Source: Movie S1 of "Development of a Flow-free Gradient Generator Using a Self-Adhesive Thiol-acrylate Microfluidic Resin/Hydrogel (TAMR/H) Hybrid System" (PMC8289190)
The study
The authors build a two-layer microfluidic device, a rigid resin with three parallel channels on a diffusive hydrogel. Chemicals diffuse from the outer flow channels into a closed, flow-free center channel. They test it with motile bacteria.

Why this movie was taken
It is the device's demonstration with living cells. Wild-type Escherichia coli RP437 expressing GFP (green; marks cells) were injected into the center channel (600 µm wide by design) after a nickel sulfate gradient had developed for about 4 h (2 mM in the source channel, buffer only in the sink channel). In the paper's matching figure the source is at the top and the sink at the bottom; the movie is presumably oriented the same way, but this is not labelled. Single fluorescence panel, 10× objective according to the methods. The printed clock runs from 11:33:05 to 11:45:46 PM (about 12.7 min; 51 frames, about 15 s apart on average). Scale bar 250 µm, horizontal; the image may be stretched.

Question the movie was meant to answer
Does the distribution of the bacteria across the channel change over time in the nickel gradient, and if so, how?

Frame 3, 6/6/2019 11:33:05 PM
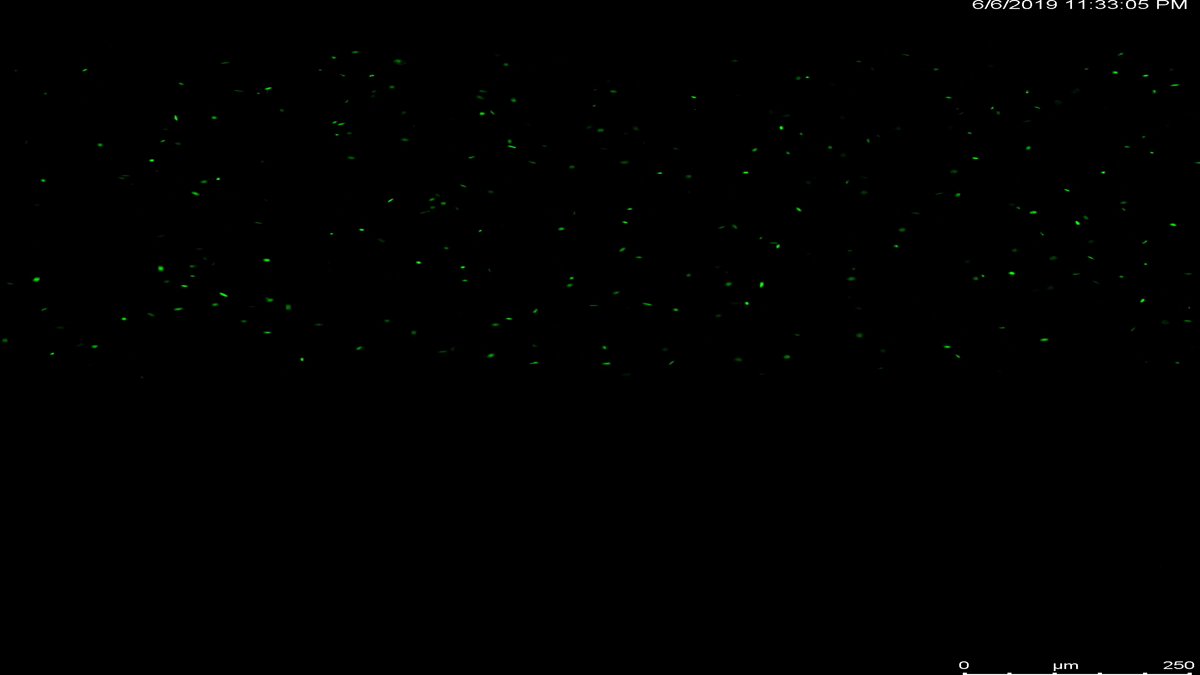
Each bright speck is a single *E. coli* RP437 cell filled with GFP, so the marker reports where cells are, not what they sense; the nickel itself is invisible. From other work, this strain swims by rotating its flagella: counterclockwise rotation bundles them for a run, and clockwise rotation causes a tumble that reorients the cell. Nickel is a known repellent sensed mainly through the Tar receptor. Rising nickel activates the kinase CheA, which phosphorylates CheY; CheY-P binds the motors and promotes tumbling. Receptor methylation resets sensitivity, letting a cell compare the present with the last few seconds. Runs down the gradient therefore last longer, and a population should drift toward lower nickel within minutes. With no flow in the channel, swimming rather than bulk transport should dominate any redistribution.

At this point the population looks unsorted. Cells lie singly and at roughly similar density from one channel wall to the other, with no band along either edge and empty hydrogel beyond, as expected soon after injection into an established gradient. Sharp and dim, blurred cells probably lie at different depths. One frame cannot show swimming; the test is whether this even spread becomes lopsided, presumably away from the nickel source.

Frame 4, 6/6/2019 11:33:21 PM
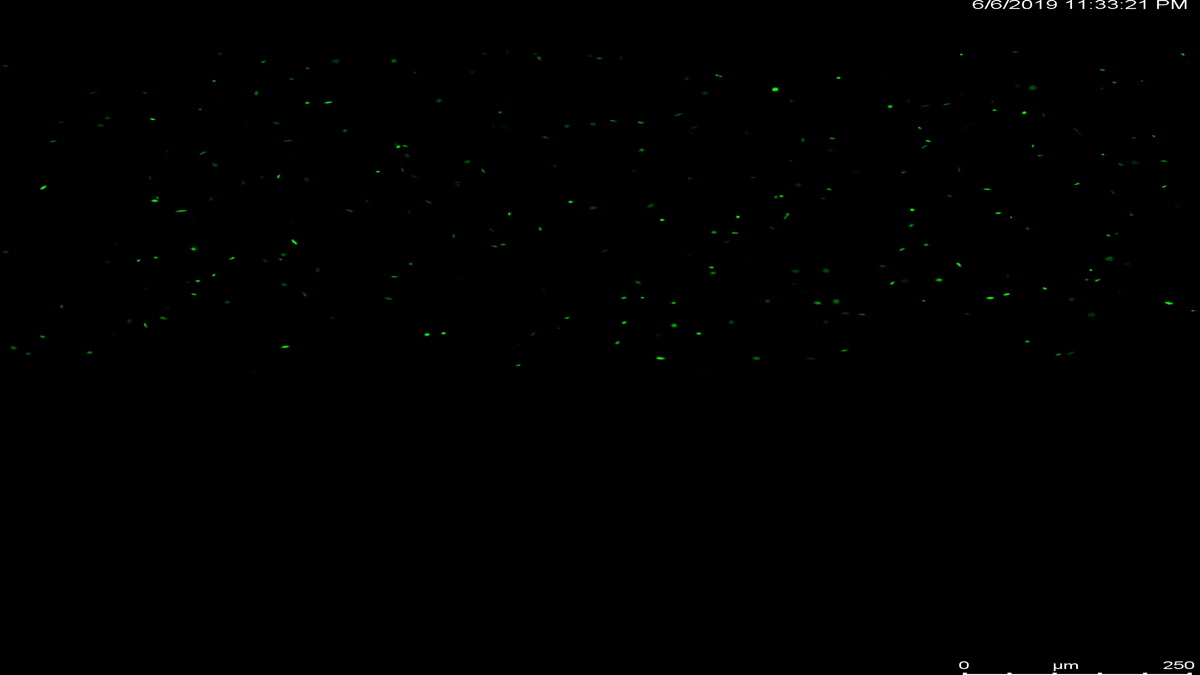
The cells have traded places without the population moving as a whole: 16 seconds on, few if any cells can be matched to their earlier positions, yet they remain scattered singly from wall to wall. This complete reshuffling fits a population that is mostly free-swimming rather than stuck to the hydrogel floor. The pattern shows no obvious shared shift, which argues against simple bulk drift, though frames this far apart cannot exclude some residual flow.

In other work, *E. coli* runs at about 20–30 µm/s and tumbles roughly once a second, so each cell probably made a dozen or more runs between these frames, enough to wander about 100 µm. A nickel bias lengthens some runs only modestly, so the net drift should be much slower than the swimming itself and need longer to show across a 600 µm channel. The lack of a clear edge bias is therefore no evidence yet for or against repulsion.

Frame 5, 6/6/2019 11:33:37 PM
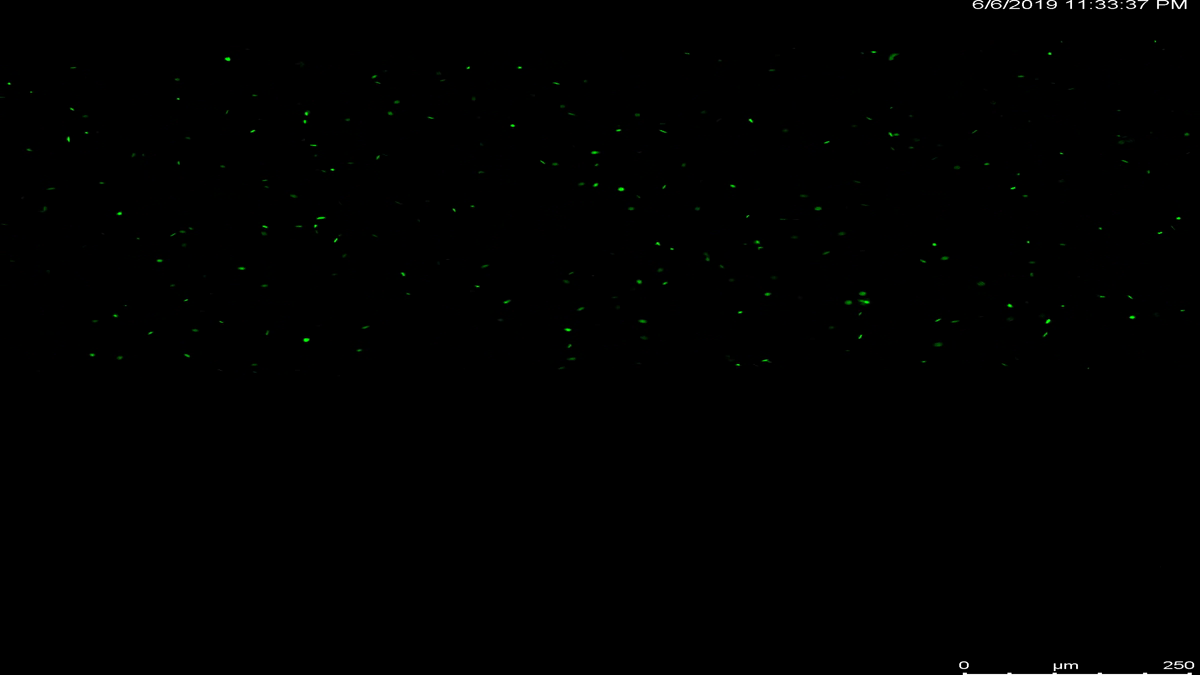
The population reshuffled again without becoming sorted. Hardly any cell can be matched to where it was 16 seconds earlier, yet single cells still span the channel at much the same density, with no convincing shift toward either wall. This second complete turnover supports continued free swimming. The mix of crisp rods and dim, blurred ones persists, so cells still probably occupy a range of depths rather than settling on the hydrogel.

A few cells lie close together in the half nearer the presumed sink, but such a small group is what chance crossings would produce, and it is not evidence of attraction or aggregation.

The lack of bias is still uninformative. If nickel repulsion gives a drift of around 1–2 µm/s, a plausible guess from other chemotaxis work, the population would shift only about 15–30 µm per interval, well below each cell's random wandering. Several minutes should be needed to see it.

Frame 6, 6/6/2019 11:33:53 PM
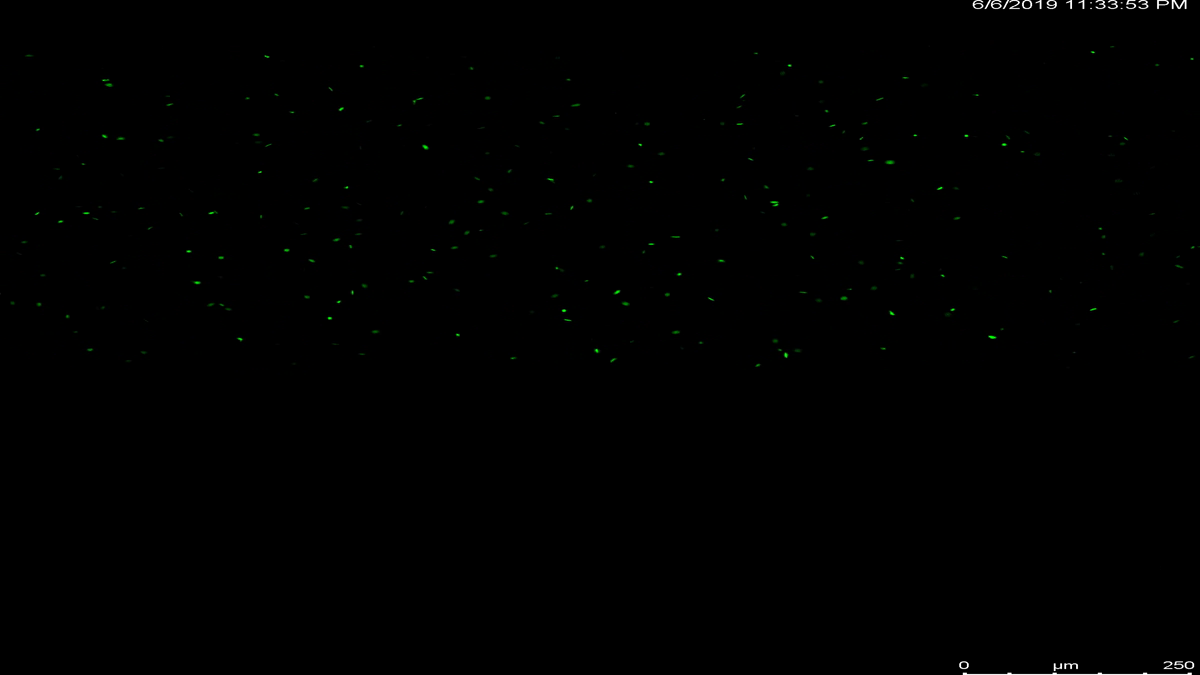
The population is still mixing rather than sorting: nearly every cell has moved again in 16 seconds, yet single cells remain spread from wall to wall with no clear excess on either side. The loose group in the half nearer the presumed sink has dispersed, which supports reading it as a chance crossing. The close pair of rods now in mid-channel deserves the same caution.

Cells turn over near the presumed source wall as well as elsewhere, so nickel there does not appear to have immobilized them. That fits known adaptation: after a rise in repellent causes a burst of tumbling, CheR and CheB adjust receptor methylation until tumbling returns to near its baseline, leaving cells sensitive to further changes. Any bias should then come from small differences in run length along the gradient. Snapshots this far apart cannot measure those, so only a slow shift in the whole distribution would reveal them.

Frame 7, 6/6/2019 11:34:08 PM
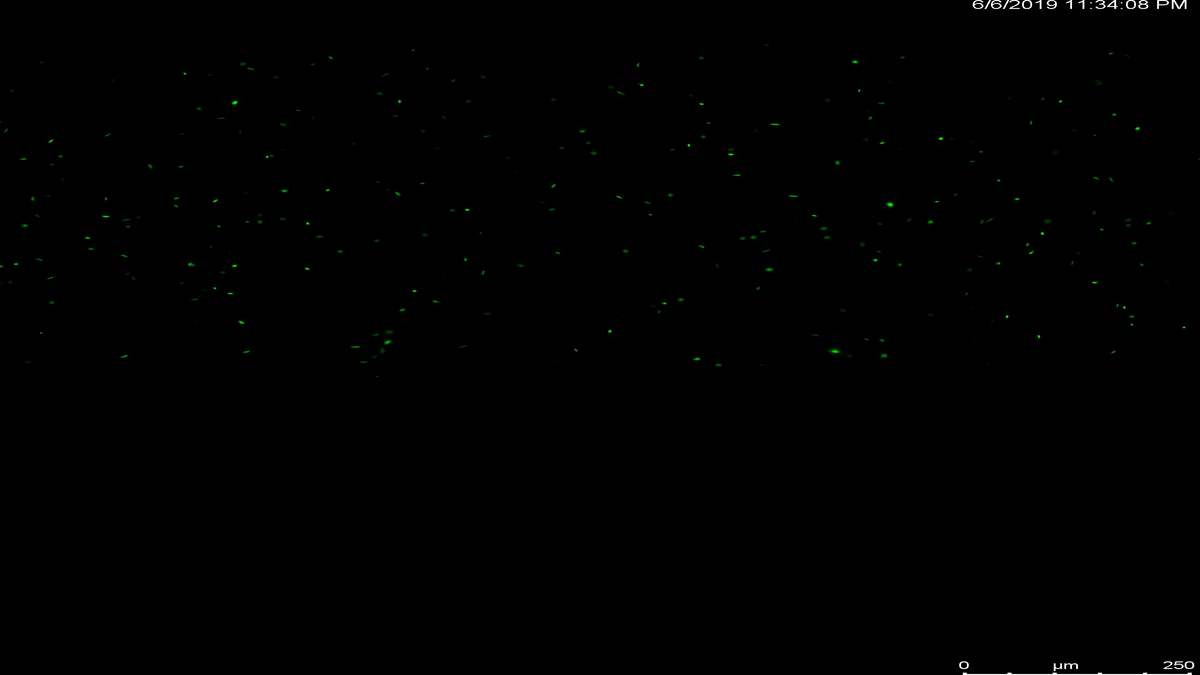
The population is still mixing without sorting. Over another 15 seconds almost every cell changed place, and single cells still reach both walls at similar density. The close pair in mid-channel is gone, so it was probably two swimmers passing rather than an attached or dividing pair. A new loose group lies beside the presumed sink wall. Swimming *E. coli* are known to linger along surfaces because hydrodynamic forces hold them there, so a few cells at one wall could reflect that, or chance, as easily as nickel repulsion. Repulsion should also thin out the source side, and cells remain there.

Many rods seem to lie along the channel, but the image's probable horizontal stretch would exaggerate this, so it says little about swimming direction.

In the 63 seconds since 11:33:05, my guessed drift of 1–2 µm/s would have moved the population only some 60–125 µm, which this sparse scatter could still hide.

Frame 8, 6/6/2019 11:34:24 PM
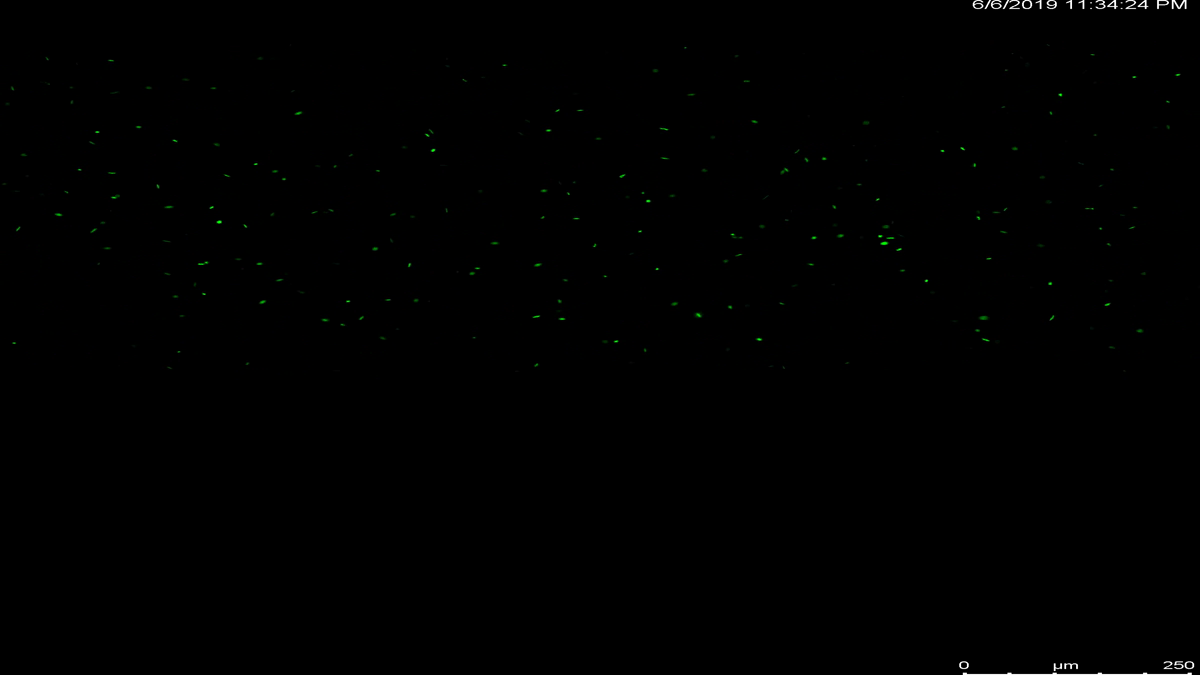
The bacteria keep exchanging places, and the population still shows no sorting. The loose group beside the presumed sink wall has dispersed within 16 seconds, so those cells were not firmly attached or durably trapped there. Chance now looks likelier than the start of a nickel-driven build-up, though brief hydrodynamic lingering at the wall remains possible.

Meanwhile, five or six cells have come close together in mid-channel. *E. coli* can gather by secreting and sensing attractants such as aspartate, but in other work that takes denser populations and longer times, so this is probably another chance crossing unless it persists or grows.

Cells are a little sparser beside the presumed source wall than in the previous frame, but they still reach it, and the sink side has gained no matching excess. The difference is within the scatter from frame to frame, so it is not yet evidence of repulsion.

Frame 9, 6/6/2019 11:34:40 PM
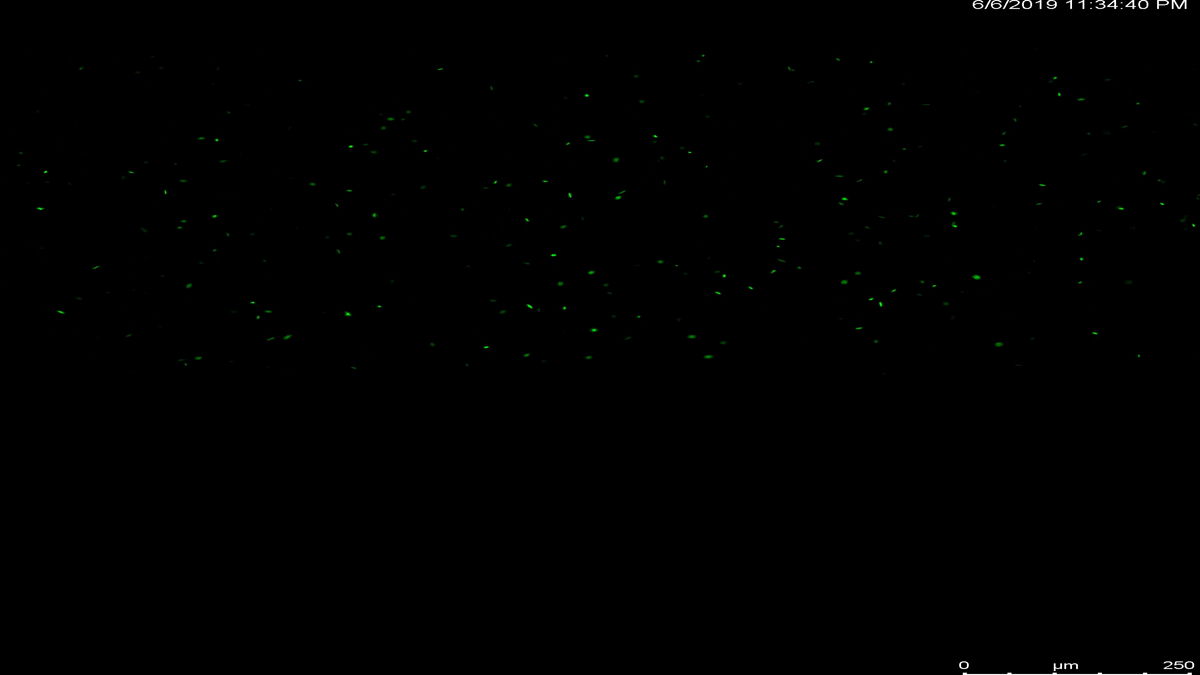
The population is still mixing, with no clear sorting. The knot of five or six cells in mid-channel has dispersed within 16 seconds, which supports a chance crossing over attractant-driven gathering. The short, loose string of cells now in mid-channel probably has the same origin. Cells still reach the presumed source wall, but the slight thinning on that side has not gone: the source-side third holds about 28% of the visible cells, against about a third earlier. Two sparse frames are still weak evidence, and the sink side has not filled in return.

My earlier drift estimates, simple speed times elapsed time, need a correction: random swimming also carries cells back up the gradient. With typical *E. coli* motility (an effective diffusion of a few hundred µm²/s in other work; PMC6478840 uses 330), a drift of 1–2 µm/s would probably give a broad, graded excess toward the sink rather than a sharp band. A strong bias might begin to show by now, but this sparse scatter could easily hide a weak one.

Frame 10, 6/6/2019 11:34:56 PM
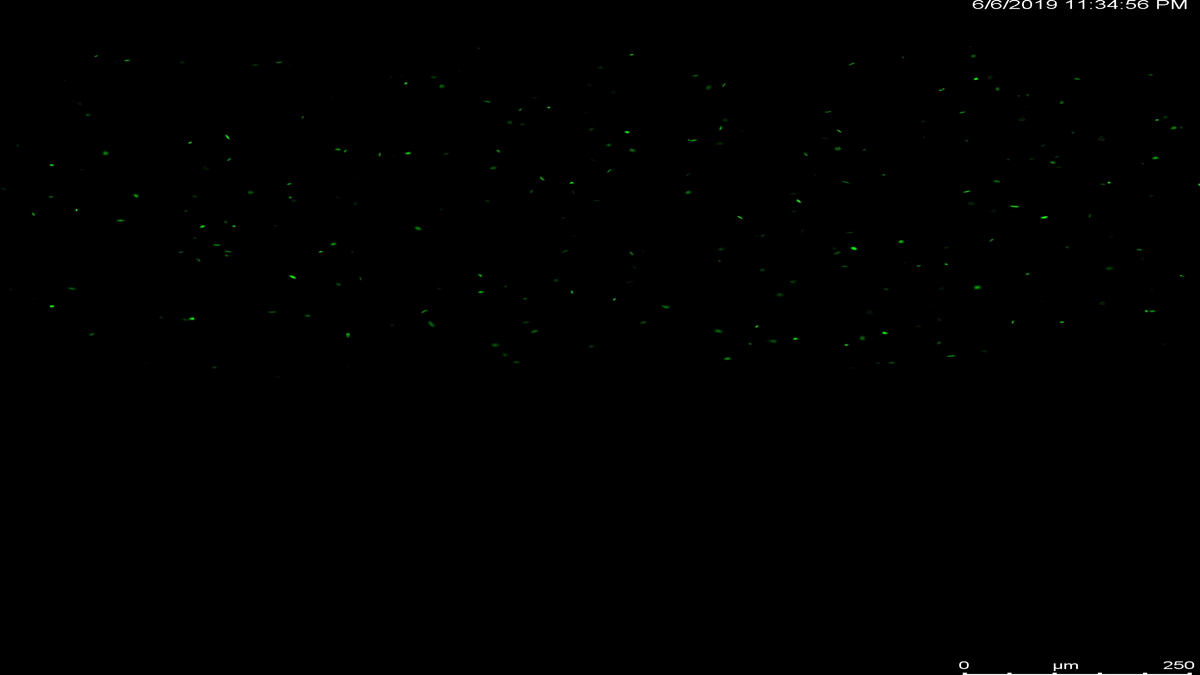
The population is still mixing without sorting. The mid-channel string has broken up within 16 seconds, as expected for a chance crossing. A dozen or so cells now lie loosely along part of the presumed sink wall, but the rest of that wall has not filled and cells still reach the source wall, so this is not yet a population-wide bias. One bright, blurred cell nearer the sink appears almost where a similar one was before; it could be a slow or poorly motile cell, or a different swimmer.

Injection itself could delay any response: fresh suspension probably diluted or displaced the nickel already in the channel. How fast it returns depends on where nickel remains. If the hydrogel floor kept its gradient, refilling a shallow channel from below should be quick. If nickel must spread again across 600 µm, several minutes are likely: another divalent ion, copper, diffuses at about 370 µm²/s in agarose gel (PMC8838780), which gives roughly eight minutes for that distance. Cells swimming at typical effective diffusion need roughly two minutes or more to redistribute over that width, so the coming minutes are more informative than those so far.

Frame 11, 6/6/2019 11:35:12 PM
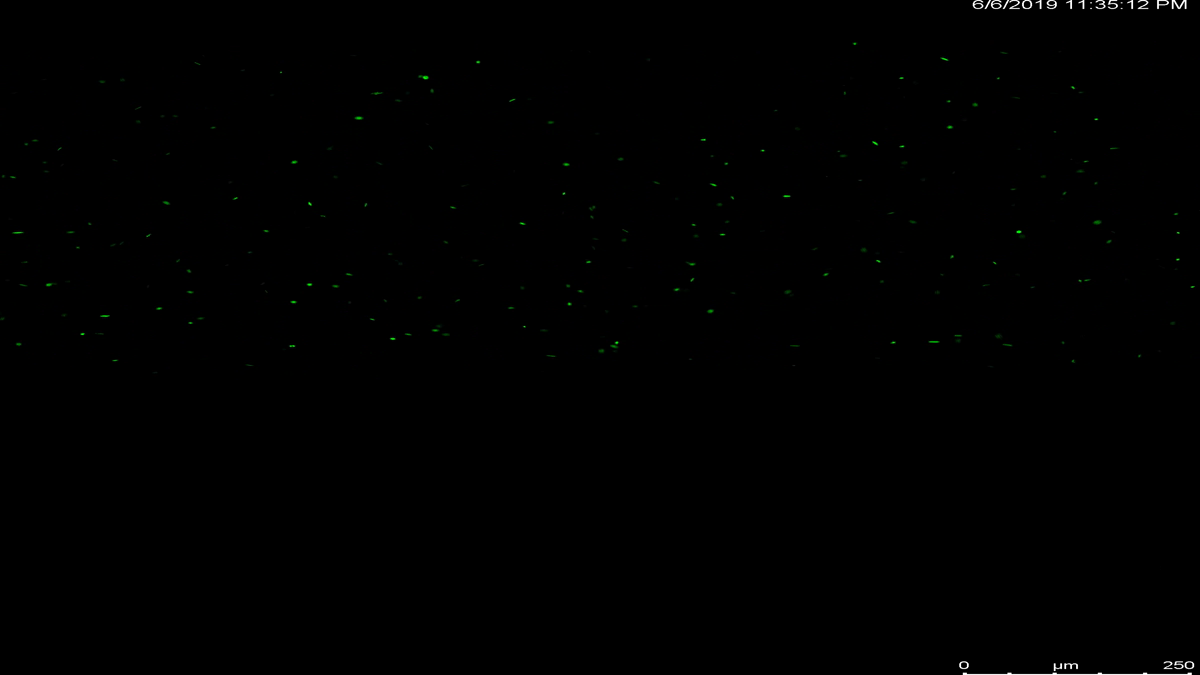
The population is still mixing, with at most a slight lean away from the presumed source nearly three minutes into the recording. The loose row of a dozen or so cells by the presumed sink wall has broken up within 16 seconds, so those cells were not held there by attachment or a stable nickel response. A looser, elongated scatter now crosses mid-channel, most likely another chance alignment of swimmers.

The few cells remaining near the sink wall include several that lie parallel to it. Swimming *E. coli* are known to align with and follow walls, which could explain this, though the image stretch exaggerates such an orientation. The longest could be a cell nearing division or one smeared by moving during image capture.

The source-side third is sparser: over the last four frames together it held about 28% of visible cells, against about a third before 11:34:24. Cells still reach that wall and the middle of the channel has gained as much as the sink side, so any repulsion is weak. Visible cells are also about a fifth fewer and dimmer than at 11:33:05, so bleaching or loss from the focal plane could contribute.

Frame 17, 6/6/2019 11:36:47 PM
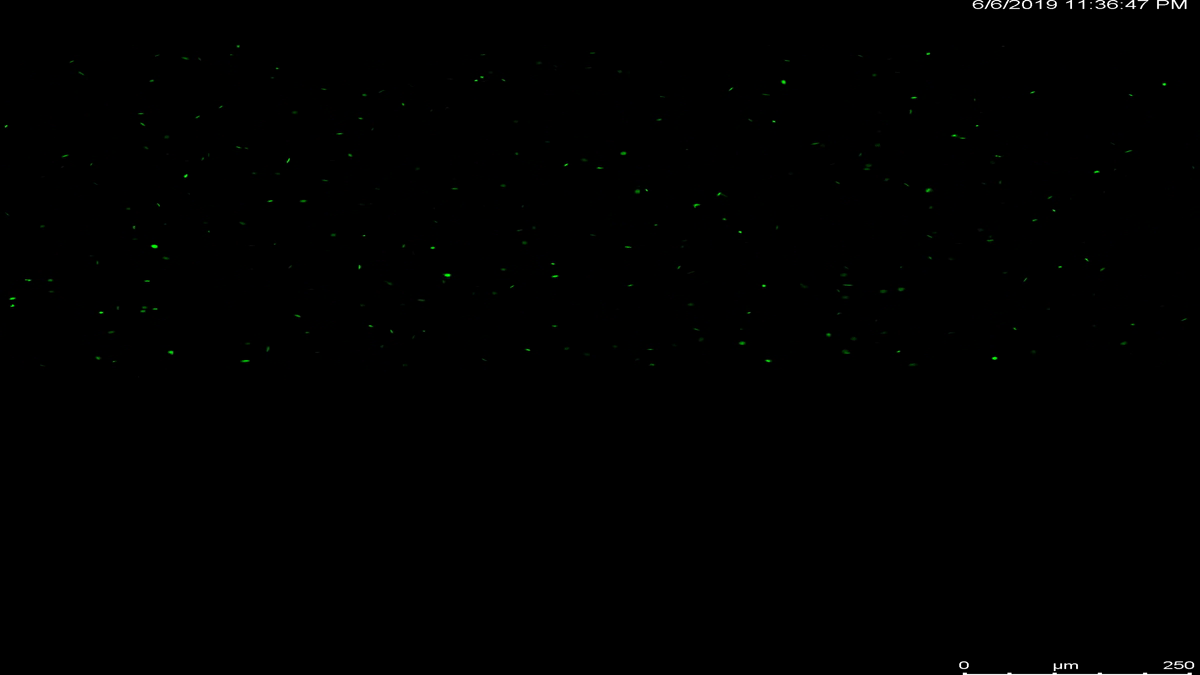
The population is still mixing, with only a slight lean toward the presumed sink after more than four minutes. Over these 95 seconds cells kept changing places, and loose groups formed and dissolved without any side steadily gaining. The small deficit in the source-side third persisted at about 28% of visible cells instead of a third, and the mean position now sits roughly 15 µm further toward the sink than at the start. Many cells near the source are dim and so probably out of focus, which could also produce part of this deficit.

One cell-sized speck appeared at the source wall at 11:35:59 and has stayed there since. It was absent before, so it is probably a cell that swam in and stuck rather than old debris.

The near-evenness carries some weight. At typical *E. coli* effective diffusion, random swimming should relax the distribution across 600 µm in two to three minutes. A sustained drift of 1–2 µm/s would then probably leave a several-fold excess toward the sink, so my earlier guess looks too high for this period; the observed lean would need only about 0.1–0.2 µm/s. The nickel change along a single run may be small for the receptors, or injection may have disturbed the gradient longer than I supposed.

